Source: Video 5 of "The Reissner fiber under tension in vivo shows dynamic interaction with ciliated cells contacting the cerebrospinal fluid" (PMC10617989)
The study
The authors image the Reissner fiber, an acellular thread of SCO-spondin lying in the central canal of the spinal cord, in living zebrafish larvae. They cut it with a pulsed laser and examine its mechanics and its relation to ciliated cells touching the cerebrospinal fluid, including sensory CSF-contacting neurons (CSF-cNs).

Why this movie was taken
It is the recording before the fiber is cut, to be compared with one made after. A 3-day-old Tg(sspo:sspo-GFP;pkd2l1:tagRFP;pkd2l1:GCaMP5G) larva, paralyzed and mounted on its side, is imaged by two-photon microscopy. GFP marks the fiber (the long thin line); CSF-cNs carry GCaMP5G (signal rises with calcium) and the red marker tagRFP. The single panel is grayscale and appears inverted, so darker means more signal; which channels are included is not stated. Rostral left, dorsal up. Imaged at 3 to 4 Hz; the caption says 75 s, but the printed clock runs to 1 min 26 s, and the file's 60 frames suggest subsampling. Scale bar 20 µm.

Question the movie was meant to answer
With the fiber uncut and no stimulus given, does the calcium signal of individual CSF-cNs change over time, and if so in which cells and how often?

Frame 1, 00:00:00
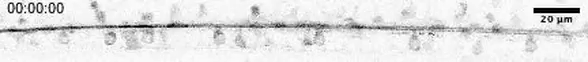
The Reissner fiber runs unbroken along the central canal, held as a nearly straight thread between two populations of CSF-contacting neurons. SCO-spondin secreted into the cerebrospinal fluid, mainly by the subcommissural organ in the brain, assembles into this fiber, which in other work is under tension and grows toward the tail. Its signal is continuous here, fading caudally probably with focal depth. The denser spots along its line need not be SCO-spondin: in the companion recording of these same cells after the cut, spots remain at matching places without the fiber, so many are probably cellular, such as CSF-cN apical extensions lying against it.

CSF-cNs lie above and below the canal, and several ventral cells narrow toward it, as expected of neurons that send a ciliated, microvillar apical process into the fluid. Their ring-like somata fit a reporter kept out of the nucleus, as GCaMP usually is. These GABAergic cells need the Pkd2l1 channel to respond to spinal bending. Earlier studies show that losing the fiber reduces their activity, though how it acts on them, by contact or through flow, is unsettled.

With the larva paralyzed, muscle-driven bending is largely removed, so this recording tests ongoing activity with the fiber intact. A few dorsal cells, including one near mid-field, and one ring-shaped ventral cell in the rostral part of the field are stronger than their neighbours. That could mean higher calcium, more reporter, better focus or tagRFP; only change over time can identify activity.

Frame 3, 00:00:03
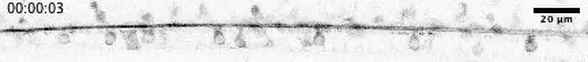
One ventral CSF-cN, far caudal in the field, is probably beginning a calcium rise. Its signal is stronger at 2 s and stronger again at 3 s, while its outline stays in place and most other CSF-cNs show only frame-to-frame flicker. A focus shift or body movement should have affected its neighbours too, and tagRFP should not change this fast, so GCaMP reporting calcium is the best reading, though a small local shift in depth is not excluded.

The increase is greatest on the side facing the canal, near the apical process. That would suit calcium entry there through Pkd2l1, but reporter-rich cytoplasm above the nucleus would look the same. In other work, these high-resistance neurons can fire after a single Pkd2l1 opening, so a lone cell could become active without a stimulus shared by its neighbours.

The fiber shows no visible break or bend accompanying the rise. The strong dorsal cells barely change, so their strength alone is not evidence of activity.

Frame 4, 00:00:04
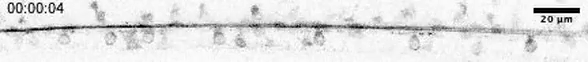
The Reissner fiber stays continuous, and no further CSF-cN shows a calcium rise that stands out from flicker. A rostral stretch of fiber that looked pale at 3 s carries strong, nearly continuous SCO-spondin-GFP signal at 4 s. Assembly or transport of new SCO-spondin could hardly fill such a stretch in about a second, so this supports the earlier view that the pale patch was not a break. The thread probably shifted slightly within the fluid, in or out of the optical section. Small sideways fluctuations of a taut fiber would do this, though noise in a thin scanned line could contribute.

The far caudal ventral CSF-cN remains strong on its canal-facing side but does not clearly rise further. Its calcium may be levelling off, since GCaMP5G signal outlasts a brief burst of firing, but a return toward its starting level is needed to confirm a transient. Its neighbours do not follow, so there is no sign of a shared drive.

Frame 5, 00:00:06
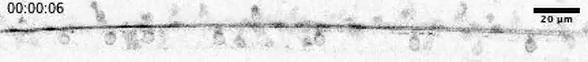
The far caudal ventral CSF-cN is probably starting to lose calcium signal. Its canal-facing side, strongest at 4 s, is weaker at 6 s, while the ring of its soma stays in place and remains well defined. A fall within about two seconds would suit GCaMP5G as calcium is pumped out or buffered after a brief burst, which favours a transient over a fixed difference in reporter. One step down is not yet a return to baseline. A mid-field ventral CSF-cN also loses a strong spot at its canal-facing edge, but that spot lies so close to the fiber that fiber movement could explain it.

The Reissner fiber remains continuous, but its rostral SCO-spondin-GFP signal is again redistributed: one short stretch is strong while the stretches on either side pale. Fiber growth is far too slow for this, so small shifts of the thread through the optical section remain likely, with scan noise possible. No shared rise appears among the CSF-cNs.

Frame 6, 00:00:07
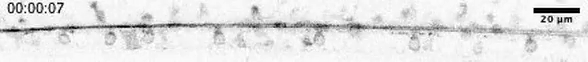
The far caudal ventral CSF-cN keeps losing signal, now across much of its soma as well as on its canal-facing side, while its ring-shaped outline stays in place. Two successive falls after the earlier rise strengthen the case for a single calcium transient lasting a few seconds. The cell is probably clearing calcium after a brief burst, with GCaMP5G's own decay slowing the apparent return. Several other ventral cells also pale slightly, so a small shift in depth could account for part of the fall. No other CSF-cN shows a rise that stands out from flicker. The rostral ring-shaped ventral cell, strong since the first frame, has weakened only unevenly, so it may be a second cell carrying raised calcium.

The Reissner fiber remains unbroken. Strong SCO-spondin-GFP signal in its rostral part now lies a little farther caudally, while the stretch just rostral to it pales. This need not be material travelling tailward: similar patches have come and gone within a second, which better suits slight movement of the thread through the optical section, or scan noise.

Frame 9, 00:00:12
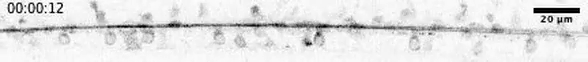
Near mid-field, a second focus of calcium activity is probably building on the ventral side. A compact patch just rostral to a ring-shaped CSF-cN strengthens in steps from 9 to 12 s, by nearly half, and the ring's canal-facing pole strengthens with it, most clearly at 12 s. The patch lies well below the fiber, so fiber movement cannot explain it, and most other CSF-cNs do not follow, which argues against a general focus shift. A small local change in depth is still possible. A faint neck of its own runs from the patch toward the canal, so it is probably a separate CSF-cN only partly in the optical section, rather than the ring-shaped cell's rostrally projecting axon.

The rostral ring-shaped ventral CSF-cN, about 40% stronger at the start than now, has settled to a faint outline by 9 s while keeping its place. It was probably clearing calcium from a burst that began before the recording.

The far caudal ventral CSF-cN is back near its starting level, completing its transient. The episodes are separated in place, which suits independent firing. The Reissner fiber remains unbroken.

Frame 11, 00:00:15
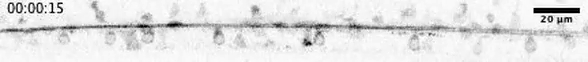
The compact ventral patch near mid-field holds its high calcium signal through 13 and 15 s, while the adjacent ring-shaped CSF-cN loses signal at its canal-facing pole. This divergence weakens the idea that they were one active cell, and suits two neighbours, with the patch either still active or clearing calcium slowly. Differences in depth leave this open.

Another ventral CSF-cN, a ring-shaped cell rostral to this pair, may be starting a small calcium rise. Its soma strengthens from 12 to 13 s and again by 15 s, by some 20 to 30%, over much of the cell body as well as its canal-facing side. Its outline stays in place while the CSF-cN just caudal to it pales, so a shared focus shift is unlikely. The step is hardly larger than the flicker of steady dorsal cells, however, and must persist to count as activity.

The Reissner fiber remains unbroken but its mid-field SCO-spondin-GFP signal pales and becomes patchier, again too fast for assembly. No matching change sweeps the CSF-cNs, so the activity still looks cell by cell.

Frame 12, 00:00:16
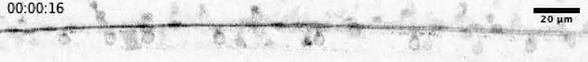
The compact ventral patch near mid-field is probably beginning to clear calcium. Its strongest core shrinks between 15 and 16 s, while the patch stays in place and remains the strongest ventral signal. The fall is a single modest step, so flicker or a slight change in depth could also produce it, and a continued decline is needed to confirm a transient. The ring-shaped CSF-cN beside it shows no new rise. A faint strand now links its canal-facing pole to the fiber's line, as expected of an apical process reaching into the fluid, but at this resolution it cannot show contact with the fiber.

The third, more rostral ventral CSF-cN does not strengthen further, so its proposed rise has either levelled off quickly or was partly flicker.

The Reissner fiber's mid-field SCO-spondin-GFP signal is more continuous again within a second, confirming that the paling at 15 s was not a break. No shared activity appears.

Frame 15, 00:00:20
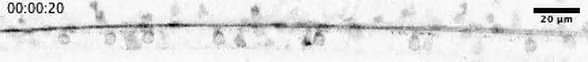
The compact ventral patch near mid-field has not cleared its calcium, so the decline I proposed at 16 s does not hold. Its strong core shrinks further at 17 s, then broadens again by 19 s and stays strong at 20 s. If this is GCaMP signal, the cell may be firing repeatedly, with new calcium entry before the last has cleared. One dip and recovery could equally be flicker or a small change in depth.

The strongest signal now lies on the side away from the canal, where apical entry through Pkd2l1 would not by itself put it. Calcium spread by spiking or a reporter-rich part of the cell could explain this. The adjacent ring-shaped CSF-cN regains some signal at its canal-facing pole and around its soma from 17 s, so a shared local focus shift remains possible.

The Reissner fiber briefly pales near this pair at 17 s but is continuous again by 19 s. The CSF-cNs show no field-wide rise.

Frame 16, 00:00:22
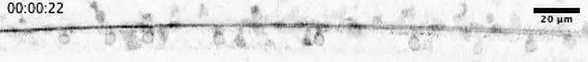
A previously near-invisible ventral CSF-cN in the rostral part of the field is probably starting a calcium rise. It lies just caudal to a ring-shaped CSF-cN. At 20 s only a faint trace marks its place, but by 22 s signal runs as streaks from beside the fiber down into the cell. The ring-shaped neighbour keeps its outline and strength, so a general focus shift is unlikely, though a thin cell at the edge of the optical section could still enter with a small local movement. If this is GCaMP, a quiet cell can sit almost at background, so the visible somata may undercount the CSF-cNs present. Persistence and decay are needed to confirm a transient.

The compact mid-field patch loses much of its strong core while the adjacent ring-shaped cell stays well defined, which favours calcium clearance in the patch over a shared depth change. The Reissner fiber remains unbroken, and activity still appears in scattered single cells.

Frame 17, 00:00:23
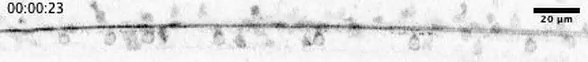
The newly visible rostral ventral CSF-cN is continuing its probable calcium rise. The separate streaks of 22 s have become a nearly continuous wedge of stronger signal, running from the fiber's line to a tapered end away from the canal. The ring-shaped CSF-cN beside it stays in place and if anything pales, which weakens a shared focus shift, though a thin cell drifting into the optical section is still possible.

A second consecutive increase over about a second suits GCaMP5G following repeated firing or sustained calcium entry. The signal fills both the canal-facing part and the deeper end, where a compact spot is strongest, so calcium is probably raised throughout the cell; the frames do not show where it entered. No pale nucleus is evident, perhaps because the section grazes the cell's edge.

The compact mid-field patch pales further, supporting calcium clearance there. The Reissner fiber remains unbroken, with no bend accompanying the rise.

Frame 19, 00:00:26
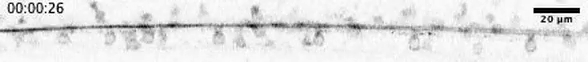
The newly visible rostral ventral CSF-cN is now probably clearing its calcium, which makes this one of the clearest transients so far. The wedge that was nearly continuous at 23 s is weaker along its whole length by 25 s, loses its strong spot at the deeper end, and by 26 s has given up about two-thirds of its rise in the same place. A rise over about three seconds and a fall over several suit a brief burst of firing reported by GCaMP5G. The ring-shaped CSF-cN just rostral also pales somewhat but keeps its outline, so a small depth change may contribute to the fall.

The most rostral ventral CSF-cN, until now a faint trace below the fiber, strengthens abruptly at 25 s and holds at 26 s. The dorsal cell across the canal from it and the next ventral cell caudally stay steady, so this is probably a calcium rise, though a cell barely in the section could enter with a small local shift.

The far caudal ventral CSF-cN, active near 4 s, strengthens modestly on its canal-facing side by 26 s; for now this is close to flicker. The Reissner fiber remains unbroken and unbent, and the CSF-cNs show no shared rise.

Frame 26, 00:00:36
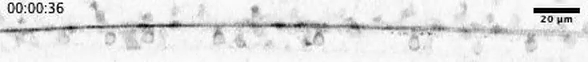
A ventral CSF-cN near mid-field, rostral to the active pair, goes through a well-resolved calcium transient. It fades almost to background by 29 s, is strong across its soma and the neck reaching toward the canal by 32 s, about two and a half times its level at 29 s, then weakens through 33 and 35 s to a faint outline by 36 s. Rising within three seconds and falling over about four suits a brief burst of firing, with GCaMP5G decay slowing the apparent return. The ring-shaped CSF-cN just rostral keeps its outline and changes little, so a shared focus shift is unlikely. Signal fills soma and neck, so where calcium entered remains unresolved.

The compact patch also strengthens again from 29 s, is strongest at 31 to 32 s and drops by 33 s, probably a second episode in that cell. The most rostral ventral CSF-cN stays raised and fluctuating to 35 s, then falls at 36 s. These overlap, but other CSF-cNs do not join, so chance is enough to explain it.

The far caudal cell dips after 26 s but from 31 s sits some 15 to 25% above its earlier rest, a small rise that could be weak activity or drift in depth. The wedge-shaped cell returns to its faint state, completing its transient, and the Reissner fiber remains unbroken.

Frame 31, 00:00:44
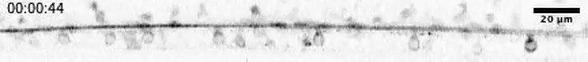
The far caudal ventral CSF-cN is firing again, in one of the sharpest calcium rises so far. Its signal sits only modestly above rest from 36 to 41 s, nearly doubles by 42 s and remains high at 44 s. The soma and neck were already in the section at rest, and neighbours change little, so GCaMP5G reporting calcium is much likelier than a depth shift. With its probable transient near 4 s, this suggests one cell active twice, nearly 40 s apart, without a stimulus. The small rise before the jump could be weak firing leading into the burst.

The neck and canal-facing cytoplasm are strongest, while a ring of signal surrounds a paler nucleus. By 44 s the basal cytoplasm is stronger too. Relative to rest, however, soma and canal-facing cytoplasm rise by similar factors, so the apical emphasis mostly reflects reporter-rich cytoplasm. Entry through Pkd2l1 followed by spiking remains possible, but sampling is too slow to trace the spread.

The compact mid-field patch fluctuates without a clear new episode, and the most rostral ventral cell declines. The Reissner fiber stays unbroken, with no visible bend at this cell.

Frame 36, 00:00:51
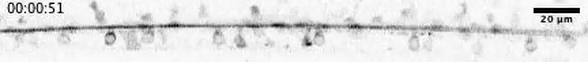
A ring-shaped ventral CSF-cN in the rostral part of the field has begun a strong calcium rise, its first since the decline seen at the start. It stays faint to 46 s, strengthens by about a third at 48 s, then jumps around the whole soma by 49 s to roughly twice its resting signal and remains high at 51 s. Its outline was already in focus and the streaky cell just caudal to it does not change, so GCaMP5G reporting a burst of firing is much likelier than a depth shift. Soma and canal-facing pole rise together by similar factors, so the frames give no sign of an apical start.

The far caudal CSF-cN clears most of its calcium by 46 to 48 s and is pale by 51 s, completing its second probable transient.

The compact mid-field patch dips at 48 s, strengthens by 49 s and is high at 51 s, and the mid-field cell rostral to it is also stronger at 51 s. The most rostral ventral cell, faint at 45 s, recovers by 49 s as well. Four cells thus rise within about three seconds, which raises the possibility of a shared drive, but other ventral and all dorsal CSF-cNs stay steady and chance is not excluded. The Reissner fiber remains unbroken and unbent.

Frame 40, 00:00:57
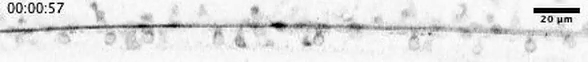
The rostral ring-shaped CSF-cN is clearing its calcium, completing a clear transient. Its signal falls steeply from 51 to 54 s, then more slowly to a faint ring by 57 s. A rise within a second or two and a fall over several suits a brief burst followed by calcium extrusion and buffering, with GCaMP5G's slow decay lengthening the tail. The soma keeps its outline and position while its immediate neighbours change little, arguing against a depth shift.

The mid-field ventral CSF-cN rostral to the active pair stays active over the same seconds: after its rise at 51 s it is stronger again at 54 s and holds to 57 s, with signal across soma and neck. A plateau this long suits repeated firing that adds calcium before the last has cleared. The compact patch loses most of its latest rise by 54 s.

Between this patch and the mid-field cell, one dense spot on the fiber's line is stronger than early in the recording and strengthens further to 57 s without moving. It is too fast to be new SCO-spondin. In the companion recording a spot persists there after the fiber is cut, so it is probably at least partly cellular, perhaps a CSF-cN apical extension whose calcium or depth is changing.

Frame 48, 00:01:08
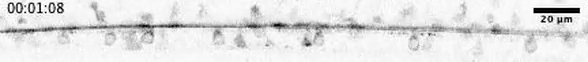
The mid-field ventral CSF-cN rostral to the active pair is ending a long calcium episode. It stays strong across its soma from 58 to 61 s, drops by 62 s and lingers at an intermediate level to 68 s, keeping its outline while the ring-shaped cell just rostral stays steady. Held high for about ten seconds since its rise near 51 s, it was probably firing repeatedly rather than in one brief burst.

The ring-shaped ventral cell just caudal to the streaky rostral cell is faint through 64 s and unremarkable at 67 s, then strengthens around its soma at 68 s. Its outline was already in focus and the streaky cell does not strengthen with it, so a GCaMP5G calcium rise is possible, though the change is small and needs to persist. The rostral ring-shaped cell active at 49 s shows a brief, small rise at 65 s that is gone by 68 s. The compact patch regains a little signal at 65 to 68 s, close to flicker.

The dense spot on the fiber's line dips at 58 s, is strongest by 65 to 66 s and weakens by 68 s without changing position. SCO-spondin cannot assemble and disperse this fast, so slight movement through the optical section, or changing calcium if the spot is a cell process, is likelier. The Reissner fiber remains unbroken.

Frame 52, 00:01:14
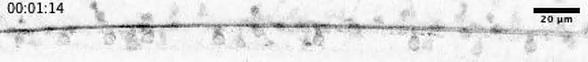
Several ventral CSF-cNs are probably clearing calcium, and no new rise stands out. The mid-field cell rostral to the active pair, already well below its plateau at 68 s, fades further from 70 to 71 s and is a faint outline by 74 s. That completes the long episode that began near 51 s. The compact patch stays strong to 70 s, then shrinks abruptly by 71 s to a small residual spot, while the adjacent ring-shaped cell remains well defined. The ring-shaped cell caudal to the streaky rostral cell is still raised at 70 s and back near its usual level from 71 s, so its modest rise was brief or partly flicker.

These declines overlap, so a shared drive or slight depth change deserves consideration, but other CSF-cNs hold steady and the timing differs, which still favours separate bursts. The Reissner fiber remains unbroken. The dense mid-field spot on its line fades in place after 71 s, through slight movement out of the optical section or, if it is a cell process, a fall in its signal.

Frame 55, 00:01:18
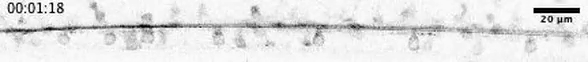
CSF-cN activity is low over these 4 s, with one small new event. The wedge-shaped rostral ventral CSF-cN, faint since its transient near 23 s, strengthens by about a third at 75 to 78 s in the same streaked shape. The ring-shaped cell just rostral stays level, so this may be a second, weaker calcium rise, though drift of a thin cell through the section remains possible.

The mid-field ventral cell rostral to the active pair is near its lowest at 75 s, then regains signal in its soma and neck at 77 s and slightly more at 78 s. Two small steps up could be the start of another calcium event. The compact patch keeps only its small residual spot, suggesting that its latest episode has ended, and the ring-shaped cell beside it remains well defined.

The dense mid-field spot on the fiber's line returns at 75 s, stays strong at 77 s and pales by 78 s without moving along the canal. A small ventral structure nearby holds its place, so a depth shift of the whole tissue is less likely than a local change. The Reissner fiber remains unbroken.

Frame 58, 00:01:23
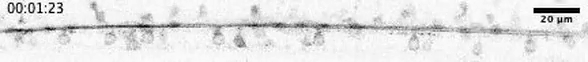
The mid-field ventral CSF-cN rostral to the active pair is probably firing again, in its third calcium episode after those near 32 s and from about 51 to 61 s. From a faint outline, its soma strengthens by 80 s and again by 81 s, and it stays strong to 83 s. The ring-shaped CSF-cN just rostral barely changes and the compact patch caudally is weak, so a shared focus shift is unlikely. A climb over several seconds suits repeated firing that adds calcium before GCaMP5G decays. Onsets roughly 20 and 30 s apart, with one short transient and one long plateau between them, suggest irregular activity rather than a fixed rhythm. Signal fills soma and neck, so the entry site remains unresolved, and decay has yet to be seen.

A faint caudal ventral CSF-cN also strengthens at 81 s, by about half over its level at 80 s, and stays raised at 83 s. The far caudal cell beyond it does not follow, so a calcium rise is likelier than a shared depth change.

The wedge-shaped rostral cell is faint again. The Reissner fiber stays unbroken and unbent beside the active cell; its SCO-spondin-GFP signal fluctuates as before.

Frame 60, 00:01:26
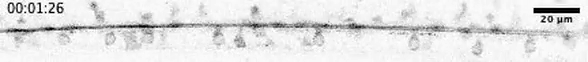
The faint caudal ventral CSF-cN noted at 81 s strengthens sharply around its soma, reaching about twice its usual signal by 86 s. The ventral cells on either side hold steady or pale, so this is probably a GCaMP5G calcium rise rather than flicker, although its decay goes unseen.

The mid-field ventral CSF-cN is beginning to clear calcium, which supports its third episode. Its soma weakens at 84 s and stays below its peak at 86 s while keeping its shape, and the ring-shaped CSF-cN just rostral stays well defined. It has not returned to baseline when the recording ends.

The Reissner fiber remains unbroken, with its signal still fluctuating in place. Over the whole recording, a minority of CSF-cNs, all ventral, show probable transients, from one to about three or four per cell, at irregular and mostly separate times. The uncut state therefore includes ongoing activity without an applied stimulus. This movie alone cannot show that the fiber drives it, and sparse sampling may miss brief events.

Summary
The Reissner fiber, built from SCO-spondin, spans the central canal between CSF-contacting neurons, which extend apical processes toward the fluid. Its signal flickers within seconds, too fast for assembly, but no break or bend appears, and the dense spots along its line stay fixed in place.

With the larva paralyzed and unstimulated, scattered ventral CSF-cNs show probable calcium transients. The far caudal cell rises near 3–4 s and again, to over twice rest, at 42–44 s. A rostral ring-shaped cell is already raised at the start, settles by 9 s, doubles at 49–51 s and decays by 57 s. A compact mid-field patch is high at 12–20, 30–32 and 49–52 s, with a weaker rise at 65–70 s. A wedge-shaped rostral cell peaks at 23 s and more weakly near 77 s. A mid-field cell is active near 32 s, from 51 to 61 s with decline to about 74 s, and again from 80 s. The most rostral cell is raised from 25 to about 41 s and again from 49 s. A faint caudal cell doubles by 86 s. Rises of one to three seconds and falls over several suit brief bursts slowed by GCaMP5G decay; longer plateaus suggest repeated firing. In other work, single Pkd2l1 channel openings can make these cells fire (PMC6143598).

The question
Partly answered. Yes, individual CSF-cN signals change with the fiber uncut and no stimulus. The strongest evidence comes from the far caudal cell (two transients), the rostral ring-shaped cell (one full transient and the tail of another), the mid-field cell (three episodes) and the wedge-shaped cell (one strong, one weak, though drift through focus is possible). The compact patch shows three or four episodes, the faint caudal cell one incomplete rise, and the most rostral cell two long, less certain ones. About seven ventral cells are therefore probably active, roughly one to four times in 86 s, while dorsal cells stay within about 20% of their usual level. Timing is mostly independent, except that four cells rise within about 3 s near 48–51 s, by chance or a shared drive. Exact rates remain uncertain: sampling is about every 1.5 s, channels are unstated, and one plane is seen.

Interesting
1. All convincing transients are ventral, while strong dorsal cells stay steady. Work in embryos likewise finds ventral CSF-cNs more spontaneously active than dorsal ones, and their activity, but not the sparse dorsal activity, falls without the fiber (PMC7591253). Fairly sure of the pattern, unsure that the cause is the same at 3 days: section depth and reporter level could bias it. Volumetric imaging normalised to tagRFP would test this.

2. A small ventral spot about 9 µm rostral to the compact patch rises and falls with it, although it is separate from it and the ring-shaped cell beside the patch does not follow. CSF-cN axons ascend rostrally (PMC4786674), so the spot may be the patch cell's axon reporting the same firing. Moderately sure of the coupling, unsure of the anatomy: a shared local depth change could mimic it. Tracing that cell in the tagRFP channel would decide.

3. The dense spots on the fiber's line, including a mid-field one that slowly strengthens to about 66 s, are probably not only SCO-spondin. In the companion recording after the cut, spots remain at matching places beside the same cells with the fiber gone. Fairly sure they are at least partly cellular, perhaps CSF-cN apical extensions against the canal; unsure whether their changes are calcium or depth. Separating the tagRFP channel, which marks CSF-cNs but not the fiber, would settle it.

